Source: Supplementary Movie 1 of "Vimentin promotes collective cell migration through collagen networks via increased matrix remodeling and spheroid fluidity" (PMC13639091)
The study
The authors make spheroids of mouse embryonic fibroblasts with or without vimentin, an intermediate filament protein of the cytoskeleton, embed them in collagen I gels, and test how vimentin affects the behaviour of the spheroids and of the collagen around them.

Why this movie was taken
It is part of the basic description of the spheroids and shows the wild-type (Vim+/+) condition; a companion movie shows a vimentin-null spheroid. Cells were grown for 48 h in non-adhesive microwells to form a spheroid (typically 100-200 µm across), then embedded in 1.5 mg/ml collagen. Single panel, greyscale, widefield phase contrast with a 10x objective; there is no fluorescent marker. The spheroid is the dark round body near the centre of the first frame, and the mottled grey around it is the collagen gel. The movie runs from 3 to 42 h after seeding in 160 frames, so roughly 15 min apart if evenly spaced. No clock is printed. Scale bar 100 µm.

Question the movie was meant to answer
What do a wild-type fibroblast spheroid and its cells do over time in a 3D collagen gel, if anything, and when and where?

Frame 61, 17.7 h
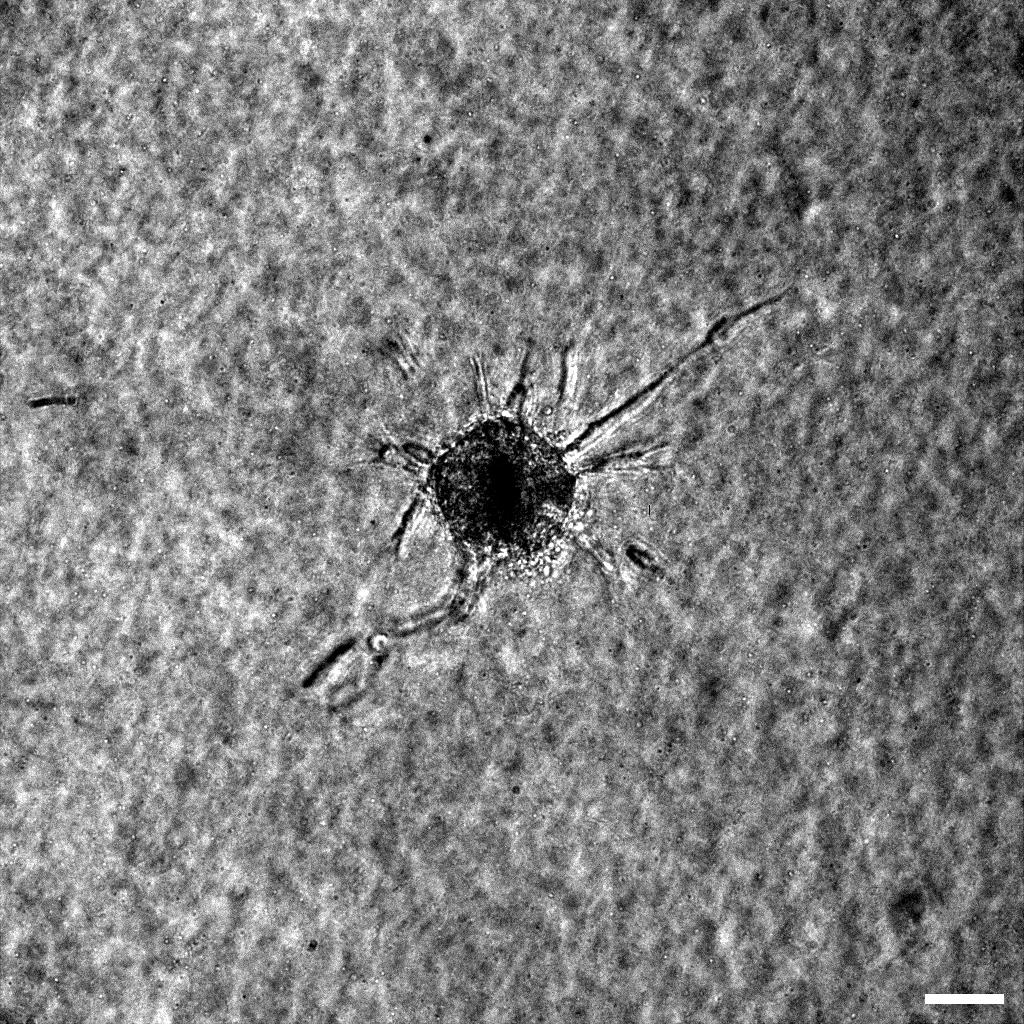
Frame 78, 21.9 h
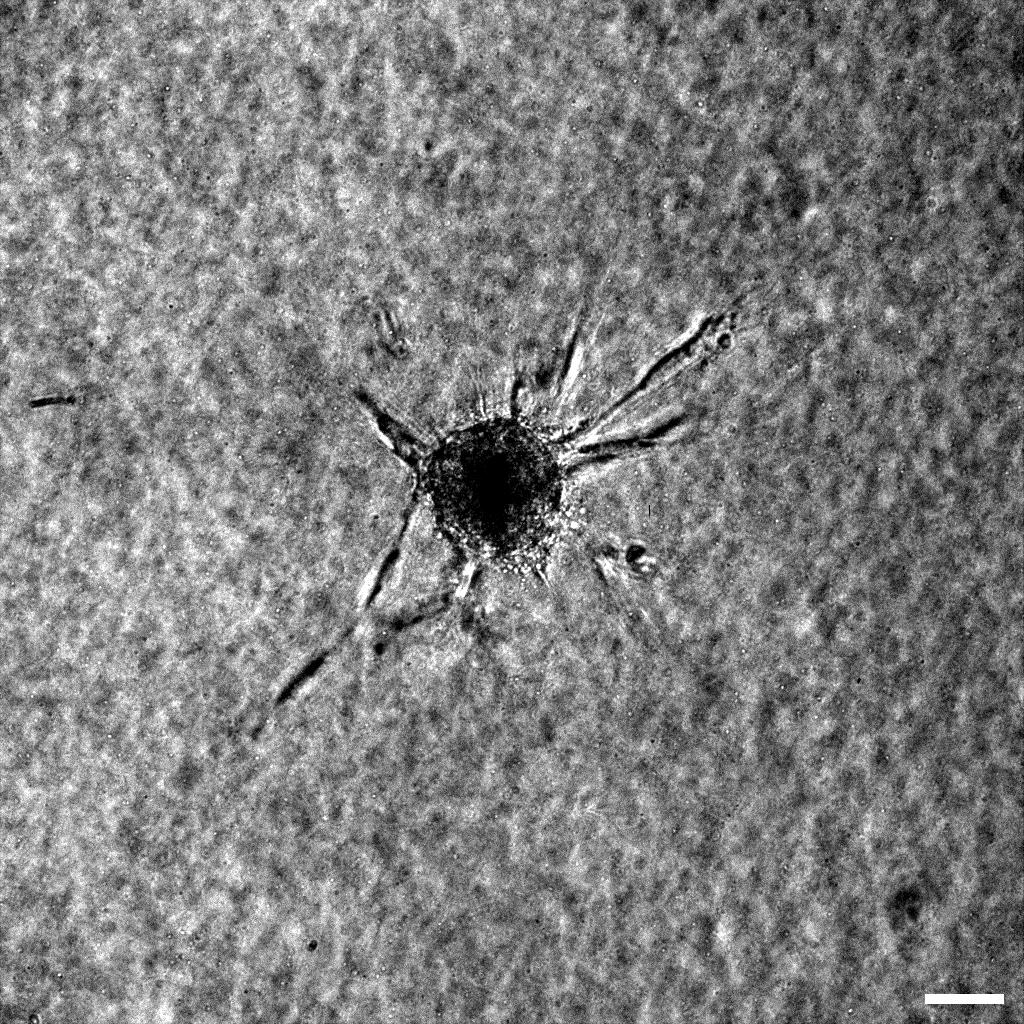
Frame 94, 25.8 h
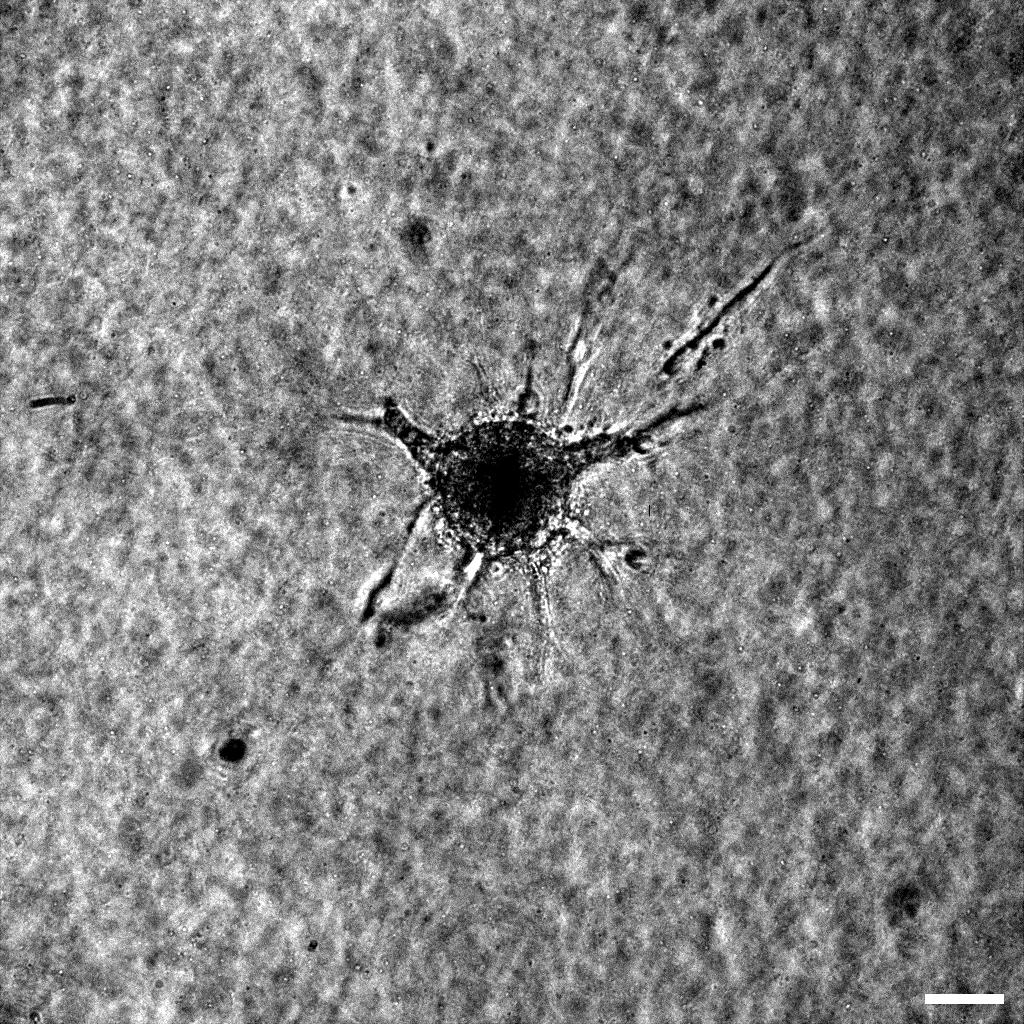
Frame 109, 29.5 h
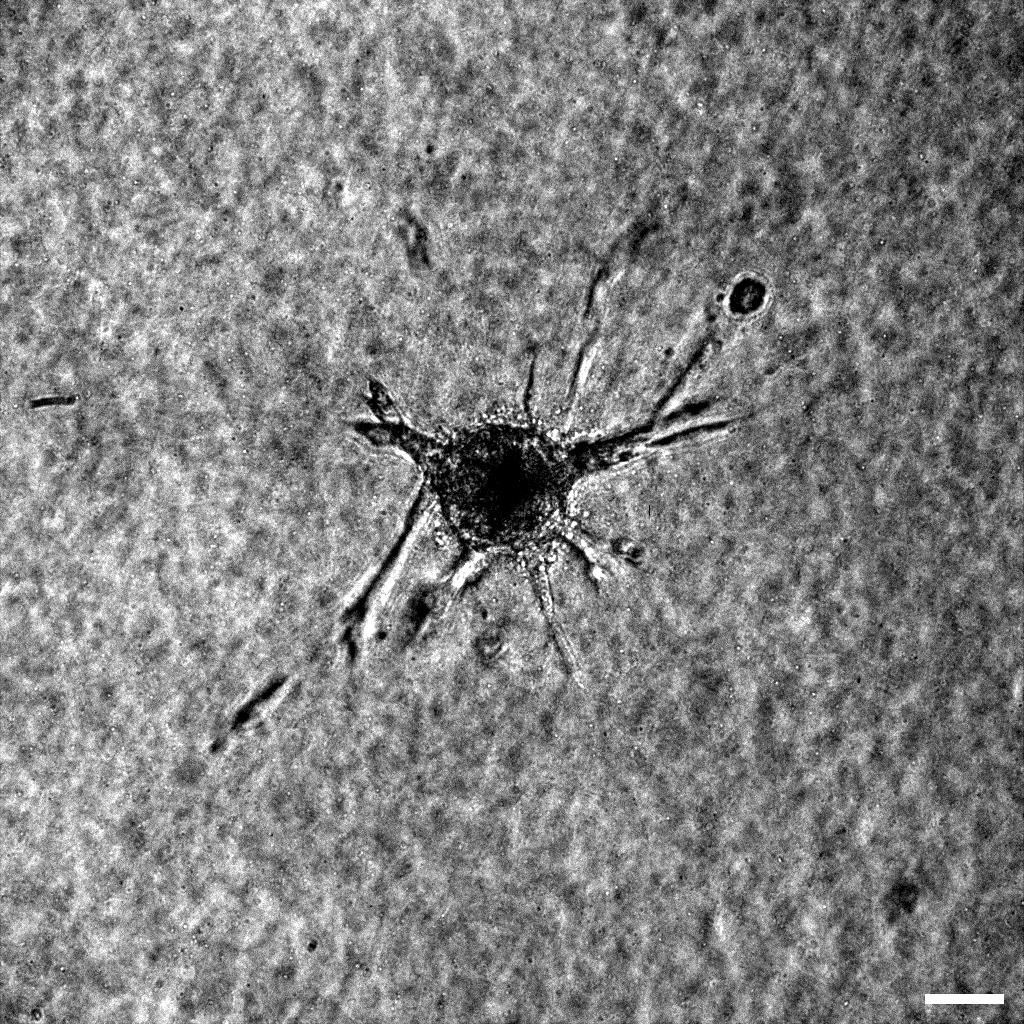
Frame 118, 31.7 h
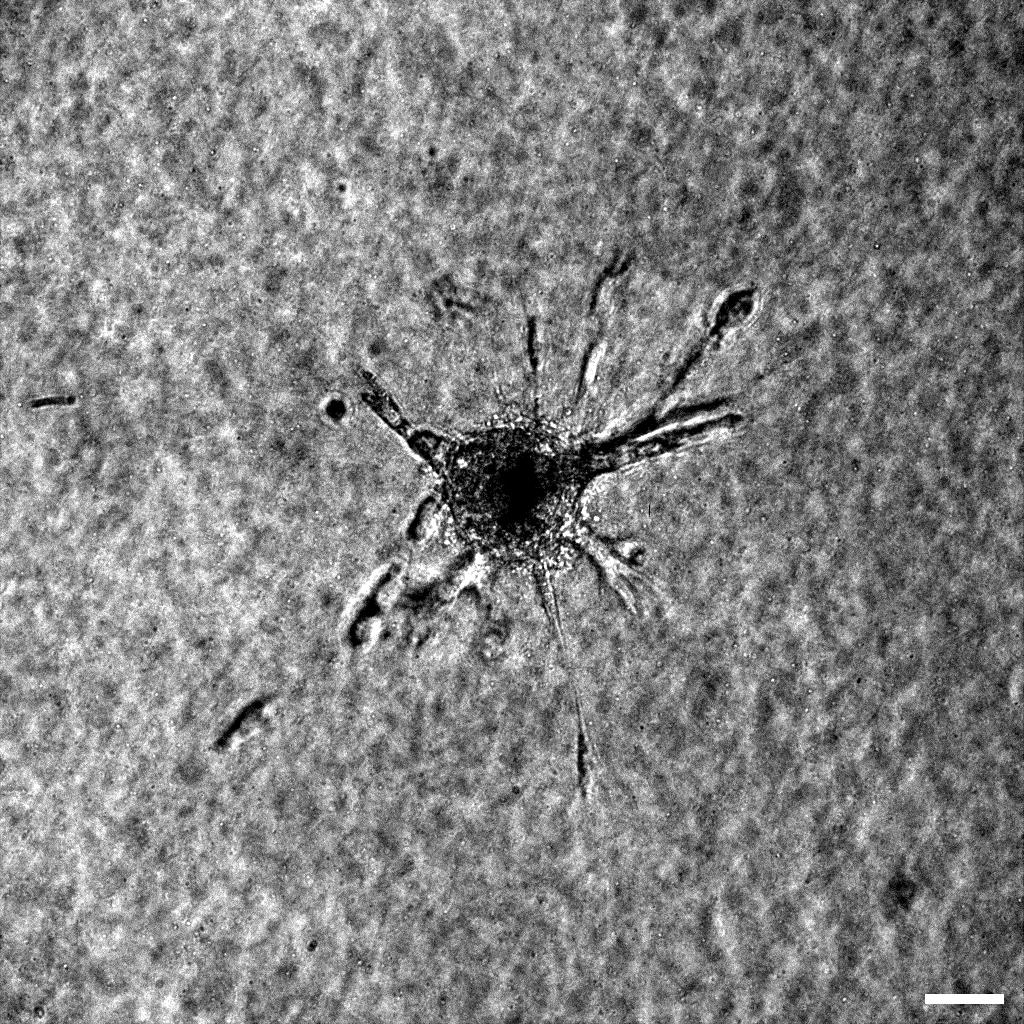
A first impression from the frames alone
Cells often lose outward persistence after they separate from the core, while attached strands and tethered cells keep advancing. Seen: the leader reverses at 16-17 h, and from about 25 to 42 h it cycles between round and long within a band of some tens of micrometres, with almost no net outward gain. The freed cell detaches at 24.1-24.6 h, rounds at 29.2-29.5 h and is still about 300 µm out at 42 h. The cell separated by 15 h is a sphere by 19.2 h and stays put. The fastest invader ran outward for hours while tethered, then shortened and stretched back inward after its tail broke. A counterexample is the cell separated at 38.8 h, which keeps crawling outward to the end. Inference: a rear tether or neighbour may supply polarity or counter-tension that holds the front outward, so that full escape costs directionality. The notes treat each event as a separate loss of grip.

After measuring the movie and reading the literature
Freed fibroblasts stall hours after detaching
In one movie of a fibroblast ball in collagen, the three freed cells that could be followed for more than eight hours all stopped gaining ground, but only hours after release, and whether losing the rear tether caused this was not tested.

Whether losing a rear tether costs a fibroblast its direction cannot be decided here: nothing was cut, no polarity or adhesion marker was imaged, and only one wild-type spheroid is shown.

What is seen is narrower. Six cells come free. All three that can be followed for more than eight hours stop gaining distance. The south-west leader hovers at 449 ± 22 µm while its length cycles between about 30 and 90 µm. The north-east cell rounds and its front falls from about 475 to 341 µm, more than the 24 µm of local gel motion. A faint north-north-west cell goes out and returns. A fourth, near the rim, is an immobile sphere and may be unhealthy. The east cell keeps going for the 3.7 h it is seen. The southern front leaves the image; its broken tail retracted outward.

The stall does not come at release. Of four measurable releases, none turned inward at once. Two clearly sped up (north-east 7 to 32, east 5 to 48 µm/h); one was faster at two of three thresholds, and one slightly slower at two of three after an outward step. In the first 4 h free cells averaged 22 µm/h with 12% of windows inward; later they averaged -2 to -5 with about 60% inward, against 25% for attached fronts. Late inward speed is near gel drift, so 'stall' fits better than 'return'. The leader's sudden reversal at frames 56-57 came as its rear reached a core-anchored chain, not as it broke away.

I first expected distance to explain this. It did not: radius was not a significant predictor, time since release was, and the gap persisted at matched radius and matched time. That weighs against my first reading and leaves a delayed tether effect open. But attached fronts are the outermost of several cells, which hides individual stalls, and fast cells are those that escape, so slowing may be regression. Windows within a cell are not independent.

The simplest account is ordinary forward movement after rear release (known in 3D matrix), followed by fading outward bias. Glioma cells leaving spheroids lose directionality in a related way, with distance. The vimentin-null movie and both bead-map movies cannot test it. The paper mentions detachment but leaves freed cells out of its area measure, and a reviewer noted that persistence was unmeasured. Main figure images were not available. Tracking many freed and strand cells individually in 3D, with laser-cut tails, would settle it.

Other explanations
1. Tether or neighbour maintains polarity and its loss acts with a delay (about 20%). FOR: the free-versus-attached gap remains at matched radius and time. AGAINST: nothing perturbed.
2. Tether holds the front outward by tension, so release stops it at once (about 5%). AGAINST: 0 of 4 events did so; E counterexample.
3. Comparison bias (about 50% as a contributor). An attached 'front' is the outermost of several cells in a strand, so one cell's stall is hidden by the next; a free trace is one cell. Also, fast cells are the ones that escape, so later slowing can be regression. FOR: E, N and W are multi-cell strands. AGAINST: SW runs then stalls as the same cell.
4. Separate grip losses or contact-driven repolarisation. About 50% for the single SW snap; contact in projection may not be contact in 3D, and adhesions are unseen.
5. Poor health: about 40% for the SE sphere (round about 22 h), 25% for NE (particles or blebs before rounding). AGAINST for NE: long again by frame 160.
6. Distance from the core (about 10% as main cause): rho -0.26, p 0.18; free cells reach few small radii, so power is low.
7. Focus, projection, edge: certain for S, contributory for NNW.
8. Gel drift: cannot give the NE fall of 100-130 µm (gel about 24 µm), but can account for much of the slow 8-20 h inward mean.

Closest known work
Nearest opened: PMC9424244 (passages), U87-MG glioma in Matrigel. Same: cells leave strands, migrate singly and radially, and lose directionality away from the spheroid (biased persistent random walk). Differs: cancer cells, decay tied to distance, no alignment to the moment of release. Left as new: only that, in 3 fibroblasts of one spheroid, the stall tracked time since release better than distance.
PMC6863396 (passages): rear retraction drives forward movement in 3D matrix. Same: rear release then advance. Differs: cancer cells, no spheroid tether.
PMC13738475 (abstract only available): force oscillations of about 30 min in fibroblast spheroids; no freed cells in the abstract.
PMC4398973, PMC4552721, PMC5988567 (not opened; abstracts in search results): contact inhibition of locomotion, possible relation to the one SW snap.
PMC13639091: source, opened.

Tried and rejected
Spliced or repeated frames: none. Gel drift as full cause: too small for NE. Late core masks include strands, so a fixed early centre was used. Blob tracker lagged in fast moves, replaced by sector kymographs. Thresholds 70/85/100 tested: NE rise holds at all three; SW-1 changes sign at 70; SW-2 is weak; E unusable at 100. First pooled set (53 attached, 29 free windows) included SE, SW-strand and S windows with object hops or edge clipping; dropped for a check (40 and 27 windows), same direction (45% v 26%, then 48% v 25% inward). Distance as the driver: not supported. Sector windows were set by eye. Movie 2 as a negative control: rejected, no comparable releases.

